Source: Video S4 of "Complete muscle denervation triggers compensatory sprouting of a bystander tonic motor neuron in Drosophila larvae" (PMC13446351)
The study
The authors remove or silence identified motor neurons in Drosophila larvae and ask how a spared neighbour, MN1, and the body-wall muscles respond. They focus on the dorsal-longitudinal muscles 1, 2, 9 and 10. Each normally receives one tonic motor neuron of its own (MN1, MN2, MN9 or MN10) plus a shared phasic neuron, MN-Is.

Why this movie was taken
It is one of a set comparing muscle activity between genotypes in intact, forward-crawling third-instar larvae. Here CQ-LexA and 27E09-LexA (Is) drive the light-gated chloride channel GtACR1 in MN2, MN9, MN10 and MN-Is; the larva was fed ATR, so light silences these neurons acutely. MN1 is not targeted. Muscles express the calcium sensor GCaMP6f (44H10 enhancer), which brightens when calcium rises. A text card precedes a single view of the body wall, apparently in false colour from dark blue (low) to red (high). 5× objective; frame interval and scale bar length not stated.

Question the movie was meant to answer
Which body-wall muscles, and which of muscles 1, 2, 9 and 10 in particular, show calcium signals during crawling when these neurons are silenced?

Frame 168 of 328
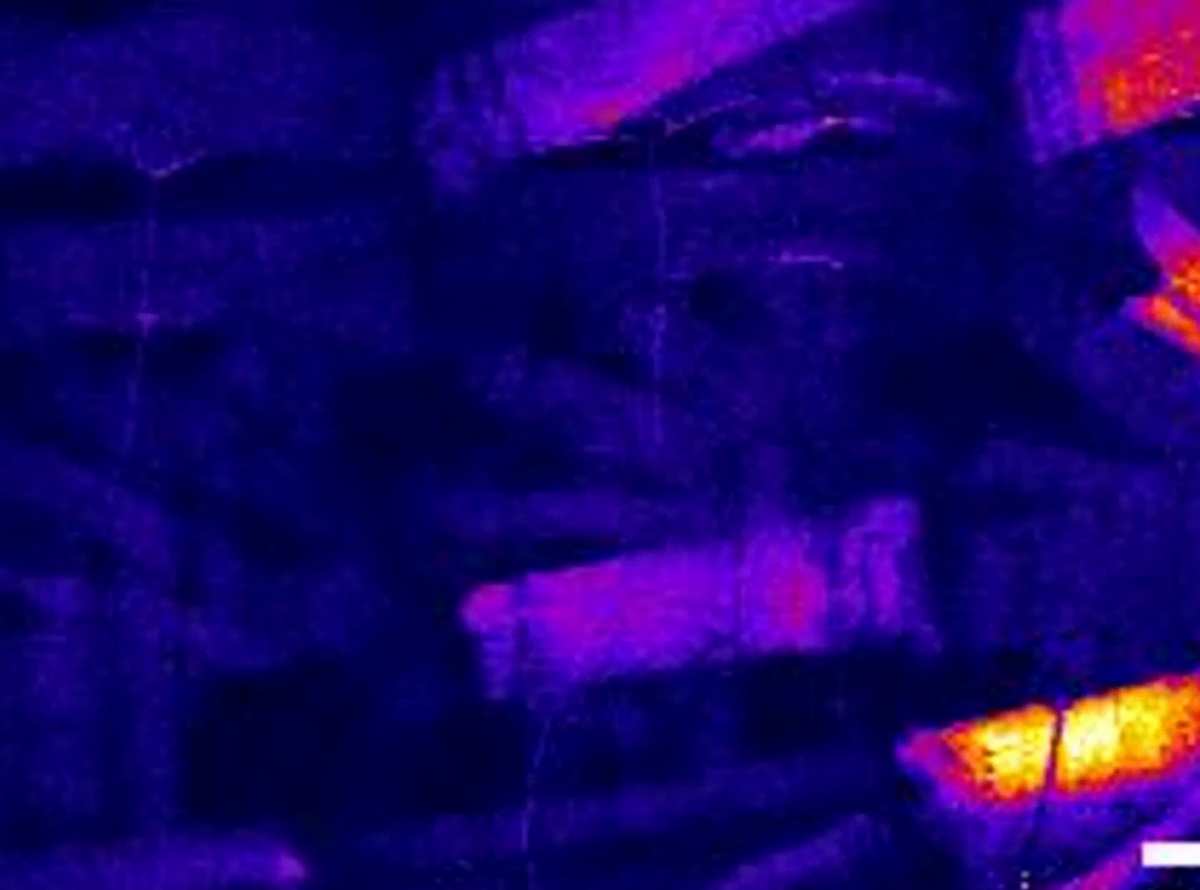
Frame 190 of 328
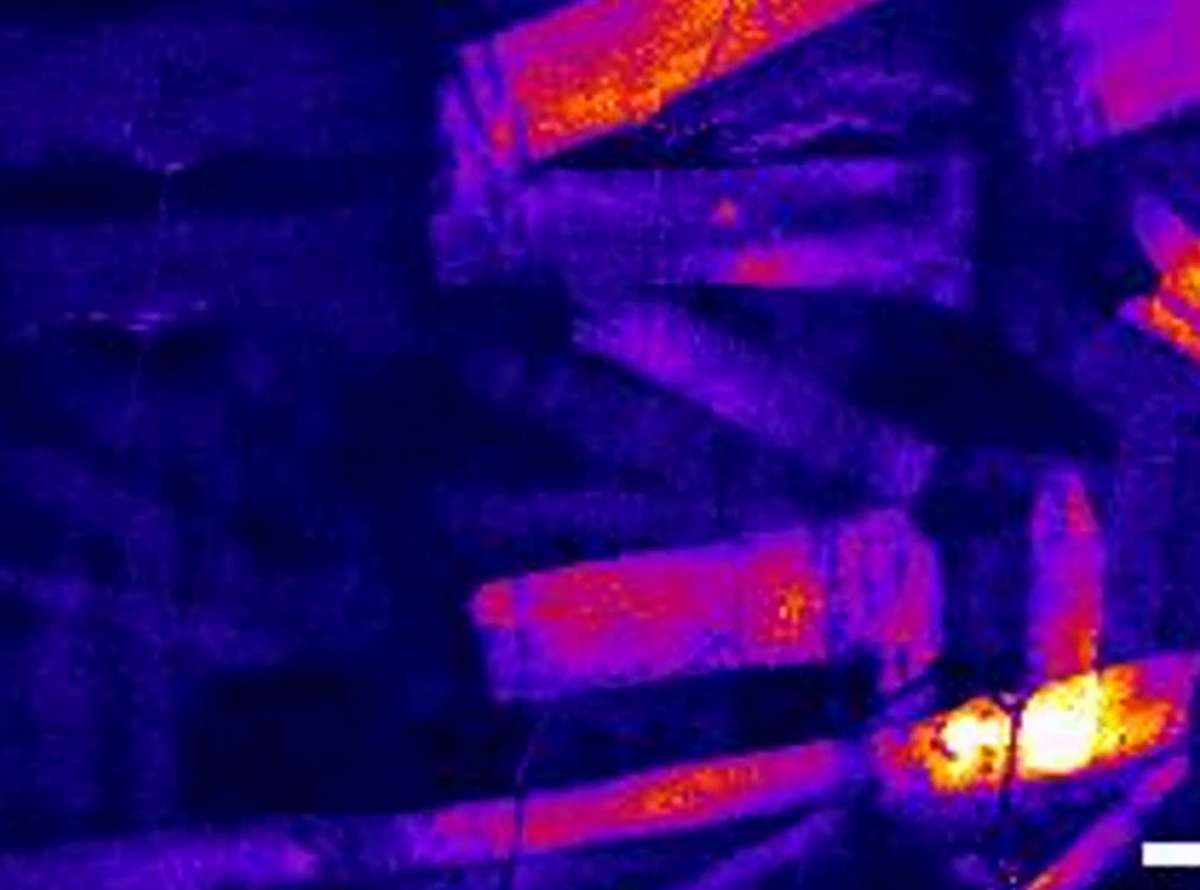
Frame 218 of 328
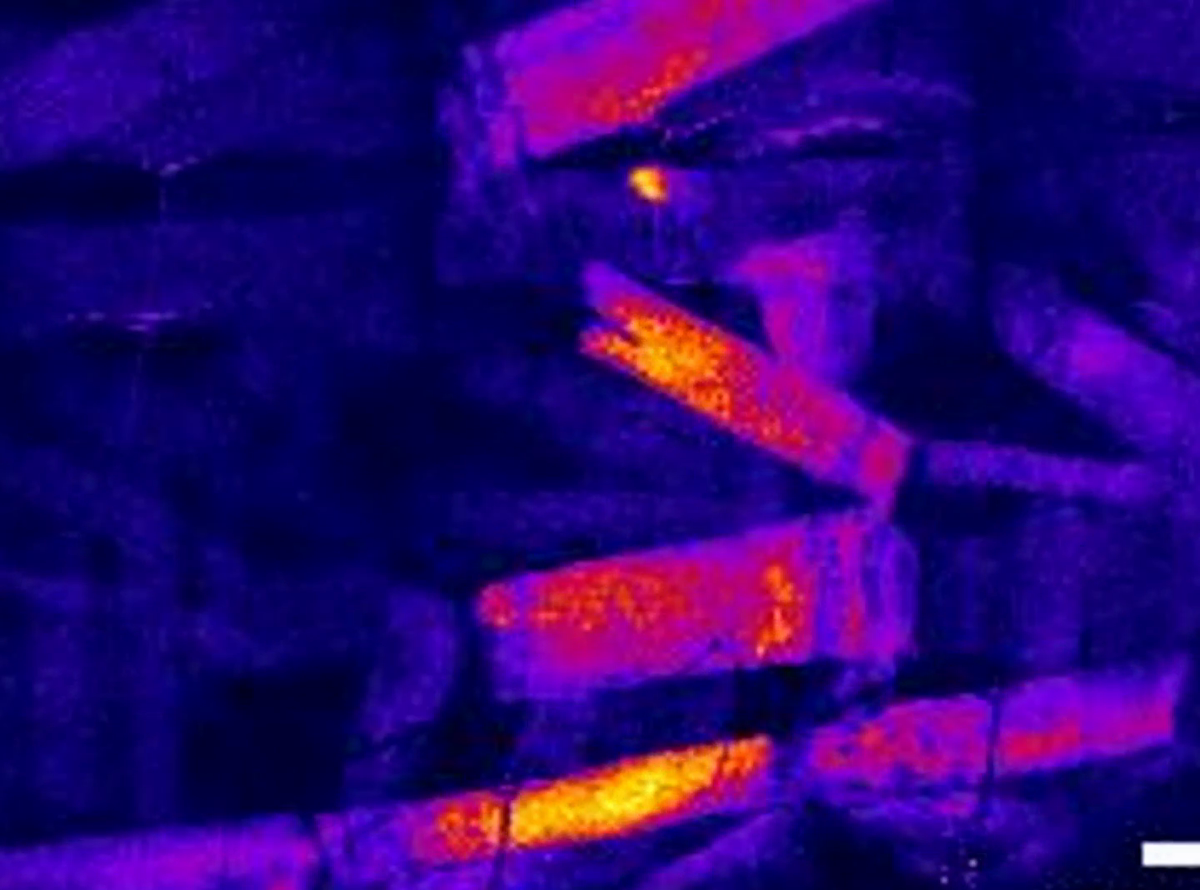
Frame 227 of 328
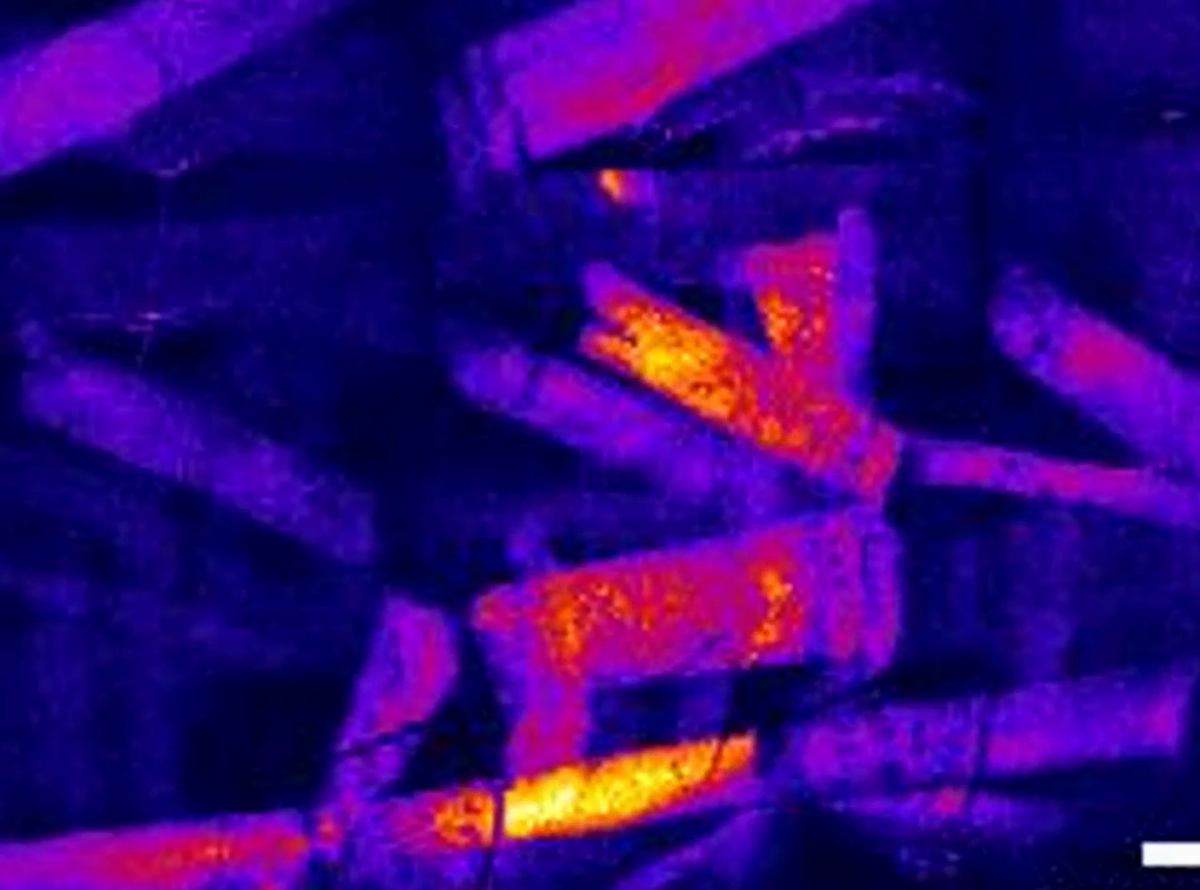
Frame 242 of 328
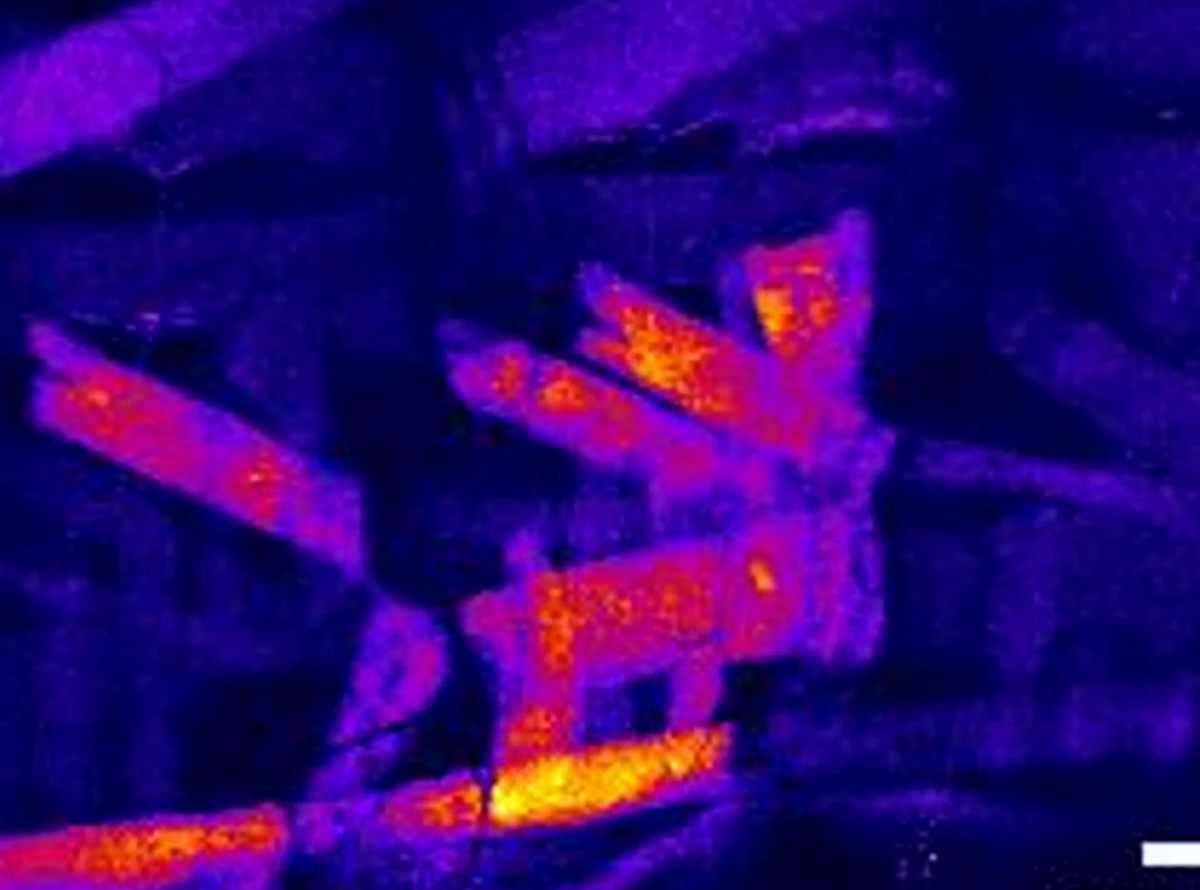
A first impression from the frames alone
Muscle 1 carries high calcium, yet the dorsal segment does not visibly shorten while the ventral side contracts. Seen: muscle 1's visible end stays in place through its high-calcium plateau, and muscle 10's two end borders keep nearly the same separation. In the same segment the ventral longitudinal fibre shortens by roughly a fifth. Established knowledge: calcium normally leads to force, but force need not shorten a loaded fibre. Inference: MN1 may activate a fibre that contracts nearly isometrically because muscles 2, 9 and 10 contribute little force, leaving a dorsal-ventral imbalance. The calcium readout alone would then overstate how far MN1 rescues dorsal movement. Mounting of the larva is another explanation, and one end of muscle 1 is cut off.

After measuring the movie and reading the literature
Active muscle 1 alone barely shortens the segment
In the one segment and one wave that could be measured, muscle 1 filled with calcium while the back of the segment shortened by only a few per cent and its underside by about 15-21%; the weak dorsal contraction is already plotted in the source paper for this genotype.

Limits first. Only one segment, in one wave of one larva, could be measured. Neither force, curvature nor the whole of muscle 1 can be read from this movie, and no untreated movie of this exact genotype exists in the set.

Within those limits the observation holds (1 of 1 segment). With the neurons of muscles 2, 9 and 10 and the shared phasic neuron silenced, muscle 1 brightens strongly. Muscle 10's ends keep their separation to within 2-3%. Muscle 1 leaves the field, so I used the next posterior muscle 1 as a border marker: the dorsal segment shortens by 2.5-6%. The ventral longitudinal fibre shortens by 21% by eye and 15% by tracker, and lateral muscle 4 by 12%. Drift or a splice would not produce this gradient.

Controls narrow the meaning. In untreated S1 the dorsal segment shortens by 40% by eye or 22% by a tracker that lost lock, so the measurement can see contraction and the stated mounting does not abolish it. Its ventral side was not measured. In S2, where dorsal inputs including MN1 are ablated, the mismatch is the same: 6% dorsal, 35% ventral. The mismatch thus marks a weak dorsal field; it does not depend on an active muscle 1 and says nothing special about that fibre.

The likeliest explanation (about 0.65) is ordinary mechanics: one muscle of four, on tonic input alone, cannot shorten the wall against its load. In dissected larvae, ablating MN-Is cut evoked force by 53% and ablating MN1 by 25% (PMC7424871). That muscle 1 pulls nearly isometrically, or that the body bends, is untested. Partial activation of muscle 1, mounting pressure on this larva, and a compliant hidden attachment remain possible.

The source paper already holds the core result. Figure 4B ii gives segment contraction of about 0.08 in this genotype against about 0.42 in control (10 hemisegments each), a significant drop, while Figure 4B i shows muscle 1 calcium retained. The text I read reports only the calcium and does not contrast it with shortening or measure the ventral side. What remains new is small: a ventral comparison in one segment. The caution that calcium alone would overstate dorsal movement is fair for this silenced group. It does not touch the paper's rescue claim, which concerns ablated larvae with sprouted MN1, where contraction was also measured and is higher. Crawling is slightly better with MN1 spared than with all silenced (Figure 4D), although contraction is not; nothing here explains that.

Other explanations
(a) Mounting: larvae are pressed under a coverslip on agarose, and this dorsal wall hardly translates. Against it as sole cause: S1, same stated mounting, shortens 22-40% dorsally (1 larva), and control averages about 0.42. Pressure on this particular larva is unknown; sole cause about 0.15. (b) Muscle 1 only partly activated (mean dF/F about 57% of control on my reading, no significance bracket seen). Cannot be separated from the main explanation; contributor about 0.5. (c) Muscle 1 shortens but its hidden end or a compliant attachment conceals it. The posterior border marker moves only 16-26 px of about 590, which argues against but does not exclude it, because the edge method also shows the left end moving 13-18 px; about 0.15. (d) Tracking or splice artefact; about 0.02. (e) GtACR1 unintentionally acting on MN1: muscle 1 calcium roughly doubles in display units, so complete silencing is excluded; partial effect not tested.

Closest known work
Nearest: PMC13446351 (source, opened): same genotype, low segment contraction with muscle 1 calcium retained. Left as new: only the within-segment ventral comparison (one segment) and the explicit calcium-versus-shortening contrast. PMC7424871 (opened): MN-Is ablation cuts maximal body-wall force by 53%, MN1-Ib ablation by 25%; same neurons and muscle, but evoked force in dissected larvae and MN1 lost rather than spared. PMC12067288 (opened): weakened synapses mostly keep normal contraction (not in Cac RNAi) through longer Ib bursts; all muscles stay innervated, unlike here. PMC7573238 (not opened; abstract only): molecular excitation-contraction coupling.

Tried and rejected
Against my reading: S2 has the same mismatch without muscle 1 calcium; S7 shortens more dorsally (14%) and the all-silenced group more on average (0.13) than this genotype although muscle 1 is silent there, which fits poorly with muscle 1 setting the result; tracker values weaken both contrasts (S4 ventral 15% not 21%, S1 dorsal 22% not 40%); the edge method shows more movement of muscle 1's left end than the template tracker. Failed methods: colour-map inversion (best mean RGB error 30); fixed-line muscle 10 kymograph; a tracked dot row at correlation 0.82-0.93 (apart from a re-lock at frame 172) that drifted, discarded. The displayed intensity in a box over muscle 10 rose from 33 to 77; an oblique or transverse muscle overlaps that box, so I drew no calcium claim from it. Rejected: 'no dorsal shortening at all', and my earlier statement that the mismatch is absent in S1, whose ventral side I never measured.

